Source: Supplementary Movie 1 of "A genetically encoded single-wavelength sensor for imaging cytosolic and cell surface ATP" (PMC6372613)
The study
The authors build single-wavelength ATP sensors (iATPSnFRs) by inserting a circularly permuted superfolder GFP into the ATP-binding epsilon subunit of a bacterial F0F1-ATPase, and test them in solution, cultured cells and brain slices.

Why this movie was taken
It is part of the first testing of the sensors in mammalian cells. HEK293 cells transiently express iATPSnFR1.0 with a secretion signal and a PDGF receptor transmembrane domain, intended to display it on the outside of the plasma membrane. Live cells are perfused and imaged by confocal microscopy; 100 µM and 1 mM ATP are added and washed out at 30-second intervals. Colour is not separate dyes: each image is pseudocoloured by F/F0 (fluorescence relative to the average of the first 25 frames; scale 0–2). The colour bar is not visible in the frames checked. One panel; printed clock 0 to 178 s over 179 frames (about 1 s per frame), played at 7 frames per second. Scale bar 10 µm.

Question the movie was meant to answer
Does the sensor's fluorescence change when ATP is applied and removed, where in the cells, and does any change depend on ATP concentration?

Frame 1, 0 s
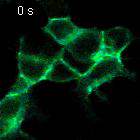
These HEK293 cells are at rest before ATP is added, and they carry iATPSnFR1.0 as an ATP detector meant to face the bath. A secretion signal directs the protein into the secretory pathway, and the PDGF receptor helix anchors it in the plasma membrane. In the bacterial epsilon subunit, ATP binding draws two C-terminal helices against the barrel domain; in the sensor, this movement should alter the surroundings of the inserted GFP's chromophore and brighten it. Cytosolic ATP is millimolar, but resting extracellular ATP is normally very low, so correctly displayed sensor should be mostly unbound.

The frame supports surface delivery: sensor outlines the cells and thin processes, while most interiors are dim. Contacts are brighter, probably because two membranes lie together there. Patches of broader signal could be membrane seen obliquely or sensor still in the ER and Golgi, which bath ATP would not reach directly. The outlines alone cannot prove which way the sensor faces.

The nearly uniform ratio colour is consistent with baseline, so brightness differences between cells mainly reflect sensor amount rather than ATP. Perfusing 100 µM and 1 mM ATP will test whether the surface pool responds, reverses on washout and scales with concentration.

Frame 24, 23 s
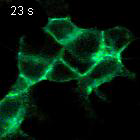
The HEK293 cells hold a steady baseline: the sensor shows no sustained rise or fall on outlines, contacts or broader patches, and the small ratio differences come and go between neighbouring frames like noise. Sensor occupancy is therefore probably constant, with no detectable ATP pulse. Mechanically disturbed cells can release ATP, but here neither perfusion nor imaging evokes a visible response. The outlines also keep their shape and position, so movement should contribute little to later ratio changes.

One refinement to the earlier note: these frames help define F0, so an average ratio near 1 is built in and cannot show that resting ATP is low. The lack of drift is the informative part, since it argues against strong bleaching or a slow change in ATP. Whether the sensor faces the bath remains untested until ATP arrives.

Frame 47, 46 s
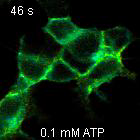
The displayed sensor is now binding ATP from the bath. Outlines and contacts are unchanged just after the 0.1 mM label appears, but by 34 s their F/F0 begins to rise, first most clearly at a junction and free edge on one side of the cluster. By 38 s the rise is widespread, and it largely holds to 46 s. The short lag is probably solution exchange, so this onset does not measure the sensor's own binding rate.

ATP is charged and crosses membranes poorly, so a quick response at the cell edge supports an outward-facing sensor. The broad patch beside the contacts and the one inside the lowest cell stay nearer baseline, fitting sensor retained in the ER or Golgi. Outlines hold their position, so movement is an unlikely cause. The modest rise suggests partial occupancy, which 1 mM can test; washout must show reversibility. A perfusion-linked pH change remains possible without a vehicle control.

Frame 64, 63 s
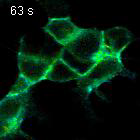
The surface sensor is releasing its ATP as the bath clears. F/F0 stays raised until about 61 s, just after the 0.1 mM label disappears. By 63 s it has dropped over much of the cluster, most clearly on free edges, the bright tip of the lower right-hand cell and thin processes, several of which pass slightly under baseline. Averaged over the cluster, the plateau had held, so perfusion probably kept ATP nearly constant despite any breakdown by surface ectonucleotidases, and the sensor does not visibly desensitise. It was not uniform, however: some thin processes lost part of their rise before washout, while the free edge at the right-hand junction and the left-hand junction kept climbing. One bath concentration would not do both, so slight movement or focus change probably contributes. The quick fall shows reversible binding, though solution exchange again probably limits its speed. Some contacts still look slightly raised, perhaps because ATP leaves narrow clefts more slowly.

The two broad patches now differ. The round cell's patch has drifted slightly up since 46 s and hardly falls at washout, fitting a mostly internal pool. The lowest cell's patch rose a little with ATP and falls back, so it may include some exposed membrane. Reversal argues against bleaching or drift, but a pH change reversing with the solution remains possible.

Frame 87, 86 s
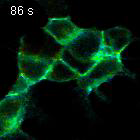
The surface sensor has returned to its mostly unbound state. Contacts that still looked slightly raised at 63 s settle toward baseline by about 71 s, a few seconds after the free edges, which fits ATP clearing more slowly from narrow clefts. With the bath clear, the sensor shows no lasting activation from the first dose, so it should be ready to report 1 mM.

From about 78 s, the ratio becomes patchy. By 86 s the left-hand junction is raised nearly as much as it was in 0.1 mM ATP, the left-hand cell's upper border and the free edge at the right-hand junction are raised less, and the lower right-hand cell's tip and margin stay slightly under baseline. ATP returning to the bath should raise the whole exposed surface, as it did before. Outlines creep very slightly toward the top cell, so that their upper sides gain signal and their lower sides lose it; membrane movement or focus drift is therefore more likely, and local ATP release less so. My earlier statement that movement contributes little holds less well here, and the next response should be judged across the whole cluster. The broad patches show no clear sustained change.

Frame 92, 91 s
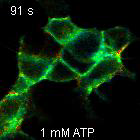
The exposed sensor is probably starting to bind ATP from the second dose. The cells stay near baseline to 90 s, when the 1 mM label appears. One second later, F/F0 jumps along free edges, at the tip and thin process of the lower right-hand cell, and at several junctions. The first dose took about 4 s to show; the same wash-in front would cross a detectable level sooner at tenfold higher ATP, so this need not mean faster binding.

The central contacts and the patch beside them change less, as expected if ATP enters clefts late and internal sensor is shielded. The patch in the lowest cell does rise, in speckles, so it may include exposed membrane seen obliquely and not only internal sensor, as I suggested earlier.

The strongest rises are one-sided slivers beside membranes, and the right-hand junction was already raised, so a small shift as the solution switches may contribute. A sustained, cluster-wide rise would confirm binding.

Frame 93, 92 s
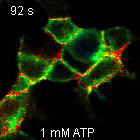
The exposed sensor is now clearly binding ATP from the second dose. Within one second, the rise spreads from scattered slivers to most free edges, junctions and several contacts. The central contacts, which lagged at 91 s, now rise along much of their length, which fits ATP reaching narrow clefts slightly later, though the one-second delay is also about the frame interval.

The broad patch beside those contacts changes far less than the membrane it adjoins, but its core does rise slightly in step with the ATP. Most of its sensor is therefore probably internal and shielded from the bath, with some exposed membrane, or blur from neighbouring membrane, mixed in. In the lowest cell, the patch's core also rises, less than its margins, so it too probably mixes retained and exposed sensor.

The spread favours binding over movement alone. However, the unevenness, including a weak response on most of the central cell's lower free edge, and lowered ratios on the nucleus-facing side of the round cell's patch suggest that a small shift or focus change still distorts local values. Many sites already exceed the first response, consistent with concentration dependence, but the plateau is needed to compare doses.

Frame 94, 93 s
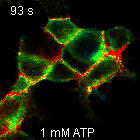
The exposed sensor is still filling with ATP, and the narrow contacts are catching up with the free edges. Between 92 and 93 s, F/F0 climbs along both central contacts, and the contact between the round cell and its upper right-hand neighbour, already rising at 92 s, climbs further. The left-hand central contact brightens most near the junction at its lower end, as expected if ATP diffuses into the cleft from there, though one frame cannot prove a direction.

The core of the round cell's patch gains a little more, and now shows about the rise that exposed edges showed in 0.1 mM, while the membrane beside it rises far more. That fits a mostly shielded internal pool with a small contribution from exposed or neighbouring membrane. The central cell's lower free edge, weak at 92 s, rises strongly only near its right end.

Along the left-hand cell's upper edge, single speckles come and go, but the border as a whole keeps its rise and gains some strongly raised spots, so its response is binding with local noise on top. The strongest junctions may be near the top of the ratio scale, which could hide further binding there.

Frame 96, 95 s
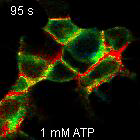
The exposed sensor remains bound to ATP across the cluster and is still filling along the contacts. The contact between the round cell and its lower right-hand neighbour climbs at 94 s and is raised along nearly its whole length by 95 s. The contact on the round cell's lower left holds its level at 94 s and looks weaker in the single frame at 95 s, although ATP is still present. The top cell's upper edge rises more evenly, and its contact with the round cell also rises modestly.

Different ATP access could delay one cleft, but would not readily lower a neighbouring one during steady perfusion, so a dip of one frame is more likely image noise or a slight shift than unbinding. The lower half of that contact still leads its upper half, which keeps my 93 s suggestion of entry from the lower end open, though the lower half might simply respond more.

The core of the round cell's patch keeps its small rise beside the strongly raised contact. Sensor freely exposed to the bath should have brightened much further, so most of the patch is probably still shielded internal sensor.

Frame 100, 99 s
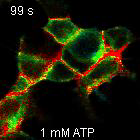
The exposed sensor is approaching a steady, ATP-bound state across most of the cluster. The contact on the round cell's lower left regains its rise at 96 s, one frame after its dip, and is raised along most of its length by 99 s, while the lower right contact stays high. The upper contact with the right-hand neighbour also climbs from 96 s. So brief a dip in unchanged bath ATP was probably noise or a momentary shift, and the climb beyond the 93 s level fits clefts filling a few seconds after the free edges.

The central cell's lower free edge still responds weakly except near its right end. ATP should reach it easily, so poor access is an unlikely cause; local movement or focus is more plausible. The core of the round cell's patch keeps only its small rise after about 8 s of visible response around it. It came up with the membrane and then stopped, so most of that pool is probably shielded rather than slow to fill.

The stronger response than at 0.1 mM is now sustained, supporting concentration dependence. It need not be tenfold larger, because binding sites saturate.

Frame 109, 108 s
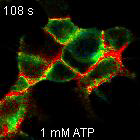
The exposed sensor has reached a plateau, with ATP binding and release probably in balance. The top cell's edges, the right-hand junction and the lower right-hand cell's margin hold their raised F/F0 through 108 s, about 17 s into the response. The sensor shows no obvious desensitisation or bleaching, and perfusion probably replaces any ATP that surface ectonucleotidases break down. The strongest junctions may be at the top of the ratio scale, which would hide slow changes, so the moderately raised edges are better evidence of stability.

The contact on the round cell's lower left is on plateau too, flickering no more than the top cell's edges do, with its lower half more strongly raised than its upper half. The tip of the lower right-hand cell and the contact between the left-hand and central cells gained a little more before levelling off, which could reflect late filling or a small shift.

The core of the round cell's patch keeps its small rise without growing, so continued ATP exposure has not opened the rest of that probably internal pool. Washout must now test whether the larger response reverses.

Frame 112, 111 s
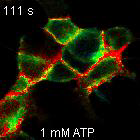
The exposed sensor stays at its ATP-bound plateau. The top cell's edges, the right-hand junction and the lower right-hand cell's margin keep their raised F/F0 through 111 s, about 20 s after the response began, so occupancy probably still tracks a steady 1 mM bath, with no sign yet of washout.

The only differences are local and brief. Where the small cell meets its left-hand neighbour, the strongly raised membrane looks weaker for one frame at 109 s and is back by 110–111 s. ATP binding would not vary so fast on one membrane under constant perfusion, so image noise or a momentary shift is the likelier cause.

The core of the round cell's patch still shows only its small rise, which continues to fit mostly shielded internal sensor. Reversibility from the higher dose remains untested.

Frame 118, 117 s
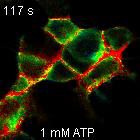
The exposed sensor is still at its ATP-bound plateau, about 26 s into the response. The top cell's edges, the right-hand junction and the contact on the round cell's lower right hold their raised F/F0 through 117 s. This response has now lasted about as long as the one to 0.1 mM, so the larger signal is not just a brief overshoot.

The lower right-hand cell's margin and the contact on the round cell's lower left hold as well, with only frame-to-frame flicker. The core of the round cell's patch keeps its small rise, unchanged or slightly weaker.

HEK293 cells are known to carry P2Y receptors that ATP can activate, but the outlines show no rounding or retraction, so any such signalling is not visibly reshaping the cells. The sensor reports ATP, not receptor activity, and release after 1 mM is still untested.

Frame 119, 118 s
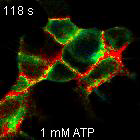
The exposed sensor remains ATP-bound, with no visible onset of release at 118 s. The top cell's edges, the right-hand junction and the round cell's lower right contact keep their raised F/F0, so ATP binding and unbinding are probably still in balance in the 1 mM bath.

The lower right contact and the adjoining part of the right-hand junction look slightly narrower or patchier than a second ago. The lower right-hand cell's margin also varies in spots, but the top cell's edges do not fall with them. Clearing ATP should lower exposed membrane broadly, free edges first, as it did after 0.1 mM, so these changes fit the earlier flicker better than early washout.

The core of the round cell's patch still shows only its small rise, adding no evidence that bath ATP reaches most of that probably internal pool.

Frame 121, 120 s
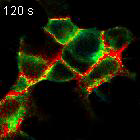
The exposed sensor is still ATP-bound as washout begins. The 1 mM label has gone by 120 s, yet the top cell's edges, the right-hand junction, the round cell's lower right contact and the lower right-hand cell's margin all keep their raised F/F0. Bound ATP is probably still being replaced from the bath, because fresh solution takes time to reach the cells; after 0.1 mM, the signal also outlasted the label briefly. The delay therefore says nothing about how fast the sensor itself lets go. Starting from tenfold more ATP, the bath must be diluted further before occupancy falls, so release could appear later this time.

Small spots vary along the contacts, within the earlier flicker. The core of the round cell's patch keeps its small rise, and the dim signal beside it curves around a darker centre, probably the nucleus, which would fit sensor held in the ER or Golgi.

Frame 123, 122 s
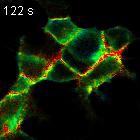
The exposed sensor is now releasing ATP as the 1 mM solution clears. At 121 s, F/F0 begins to slip at the tip of the lower right-hand cell and along the contact below the small left-hand cell; by 122 s it has fallen across the cluster, including the top cell's edges. This coordinated loss, led by exposed margins, fits unbinding better than the earlier local flicker. The larger response is therefore reversing, though not yet fully.

The core of the right-hand junction and parts of the round cell's lower contacts stay raised. ATP probably clears more slowly from these clefts, but their stronger starting signal, perhaps clipped by the scale, could also make the fall look later. The core of the round cell's patch loses part of its small rise at the same time, so that small rise did follow the bath: it probably comes from exposed membrane within or beside the patch rather than from the shielded sensor.

My suggestion of later release after 1 mM gains little support: the onset comes within about two seconds of the label disappearing, similar to the first washout.

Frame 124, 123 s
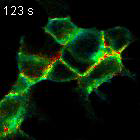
The exposed sensor is losing most of its remaining ATP within this second, and the free edges lead. F/F0 approaches baseline along the top cell's upper edge and falls at the lower right-hand cell's tip and margin to about what they showed in 0.1 mM. The round cell's lower contacts and the right-hand junction have also dropped, but remain more strongly raised. This order repeats the first washout, so ATP probably clears more slowly from narrow clefts, although these contacts also started higher.

The lower right contact falls further near its lower end than toward the junction. ATP escaping from the cleft's open end could explain that, but so could the junction's stronger starting signal. The junction's core is now coming off the top of the scale, so its loss is becoming visible.

Dim, raised patches beside the right-hand contact and the left-hand junction persist away from the membrane outlines, which fits slight movement better than bound ATP. The round cell's patch keeps only a faint rise.

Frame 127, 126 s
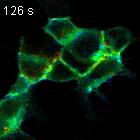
The sensor in the contacts is giving up its last bound ATP in a slow tail, after most free edges reach baseline at about 124–125 s. The right-hand junction is only moderately raised by 124–125 s and less so at 126 s. The contact on the round cell's lower left is close to baseline, but the lower right one, above all near the junction, and the contact between the left-hand and central cells are still raised about as much as in 0.1 mM. Identical sensor should release ATP at the same rate everywhere, so this lag probably reflects ATP lingering in narrow clefts, although movement could leave some residual signal.

The lower right-hand cell's tip and the membrane just below the junction again dip slightly under baseline, as they did after the first washout. The sensor cannot fall far below its resting state by losing ATP, so a small focus shift, local bleaching or a solution effect is more likely.

The raised patches beside the left-hand junction and right-hand contact also shrink during washout, so my attribution to movement was too firm: they may include exposed, ATP-bound membrane. The core of the round cell's patch is close to baseline again.

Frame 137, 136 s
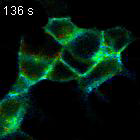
The surface sensor finishes releasing ATP and returns to a mostly unbound state, so the response to 1 mM is also reversible. The slow tail ends in the contacts. By 128 s the right-hand junction has lost most of its remaining rise, while the round cell's lower right contact keeps a small rise near the junction until about 131 s and is close to baseline by 136 s. This is about ten seconds behind the free edges, longer than after 0.1 mM, as expected if a cleft loaded with more ATP takes longer to fall below a detectable level.

From about 128 s, most free edges, including the top cell's, pass slightly under baseline, most deeply at the lower right-hand cell's tip and margin. The round cell's patch does not follow; its ratio stays near or slightly above baseline, so bleaching of the whole field is unlikely. A small focus shift or a passing effect of the solution change on surface sensor fits better; the movie cannot separate them.

Dim raised specks around the left-hand junction outlast the contacts, so bound ATP explains them only partly; movement probably contributes.

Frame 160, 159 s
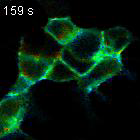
The surface sensor stays mostly unbound, ready to bind ATP again. From 136 to about 145 s most free edges sit slightly under baseline; by 150–159 s the top cell's edges and the junctions have drifted back to about baseline, while the lower right-hand cell's tip and margin recover only partly. The round cell's lower contacts hold close to baseline throughout. Recovery argues against irreversible bleaching as the main cause of that dip, and nothing resembles a new ATP response. Washout therefore seems complete within what this ratio can detect, and exposure to 1 mM ATP leaves no lasting activation of the sensor. The cells keep their outlines and contacts, so neither ATP dose has visibly reshaped them.

The remaining differences are local. Raised signal along the left-hand cell's upper border and at the left-hand junction persists, and looks more continuous by 159 s, more than 35 s after release began. The free edge at the right-hand junction and the top cell's interior beside the round cell are raised as well. Trapped ATP should fade rather than strengthen, and on the round cell's side of that last contact the ratio is lowered, as expected from a slight creep of the membrane measured against the fixed F0. Local ATP release cannot be excluded. The round cell's patch drifts slightly up.

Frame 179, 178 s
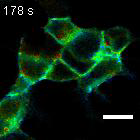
The surface sensor stays in its mostly unbound state to the end of the movie, almost a minute after 1 mM ATP began to clear. Most free edges and the round cell's lower contacts lie near baseline, with a slow upward drift to 178 s. The lower right-hand cell's tip remains slightly under baseline, while the left-hand junction, the left-hand cell's upper border and the free edge at the right-hand junction go on rising. Outlines have crept very slightly toward the top cell, raising the ratio on their leading sides and lowering it behind, so these opposite offsets fit membrane movement better than lingering ATP.

Across the movie, exposed membrane brightens reversibly with each dose, and more at 1 mM, so the sensor reports extracellular ATP in a concentration-dependent way. Two doses cannot give its affinity, and solution exchange probably masks its kinetics. My earlier pH caution can be narrowed: unbuffered ATP would acidify the bath, which generally dims GFP, so acidification would not explain brightening.

The round cell's patch gave no clear response to 0.1 mM and only a small, reversible one to 1 mM. Its sensor is probably mostly internal and shielded from the bath, and perhaps already occupied by ATP, which is present in the ER lumen of other cells (PMC6113206).

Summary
HEK293 cells deliver iATPSnFR1.0 through the secretory pathway to their plasma membrane, where it outlines edges and contacts. ATP binding to the epsilon subunit is thought to change its shape and brighten the inserted GFP, so F/F0 tracks how much of the sensor holds ATP.

The sensor keeps a steady baseline until 0.1 mM ATP reaches the cells. Its ratio begins to rise at 33–34 s, is raised widely by about 36 s, holds until about 61 s, and falls by 63 s, with contacts settling by about 71 s. After a patchy interval, 1 mM ATP produces a stronger rise from 91–92 s, which stays up to 120 s. Free edges lose most of their response at 122–123 s; contacts follow by about 128–136 s. Most free edges then dip slightly under baseline and recover by about 150 s, and the cluster ends near baseline at 178 s apart from a few slowly rising sites. Solution exchange probably sets much of this timing. The bright core of the round cell's patch, probably mostly internal sensor, shows only a small rise in 1 mM.

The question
The movie clearly shows that sensor fluorescence rises with ATP and falls on washout: compare 0 and 91 s with 108, 122 and 178 s. The response lies mainly on free edges and contacts; at 108 s the round cell's patch changes far less, about as much as exposed edges did in 0.1 mM. This supports an outward-facing surface pool, although outlines shifted slightly and internal location was not marked. In another surface-displayed ATP sensor, the response was likewise confined to the membrane and internal signal did not change (PMC5679667).

Concentration dependence is answered partly. The 1 mM plateau (108 s) exceeds the 0.1 mM plateau (46 s), but two doses in fixed order give no affinity, and the strongest junctions are at the top of the scale. Without a vehicle or non-binding sensor control, solution effects are not fully excluded.

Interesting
Contacts lose their response up to about ten seconds after free edges. Narrow clefts may retain ATP and prolong local signalling. I am moderately confident in the lag, less in its cause, because contacts start higher. Perfuse an inert fluorescent tracer and compare its clearance with sensor decay, in sparse and confluent cells.

The round cell's patch rises only slightly during 30 s in 1 mM ATP, most on the side facing the contacts, and the rise reverses at washout. Most of it may be sensor retained in the ER or Golgi, perhaps already occupied by lumenal ATP, with exposed or neighbouring membrane supplying the small response. I am fairly confident that most is shielded, but not where it lies or whether it is occupied. Use organelle markers, surface-only antibody labelling, and membrane permeabilisation with controlled ATP.

The left-hand junction and adjoining cell border stay raised after washout and strengthen to 178 s. Outlines creep slightly toward the top cell, with leading sides raised and trailing sides lowered, so slow membrane movement or focus drift is likeliest; receptor-driven remodelling or local ATP release is possible, with low confidence, since patchiness began before 1 mM. Add an ATP-insensitive membrane marker, then test apyrase and P2Y blockers separately.

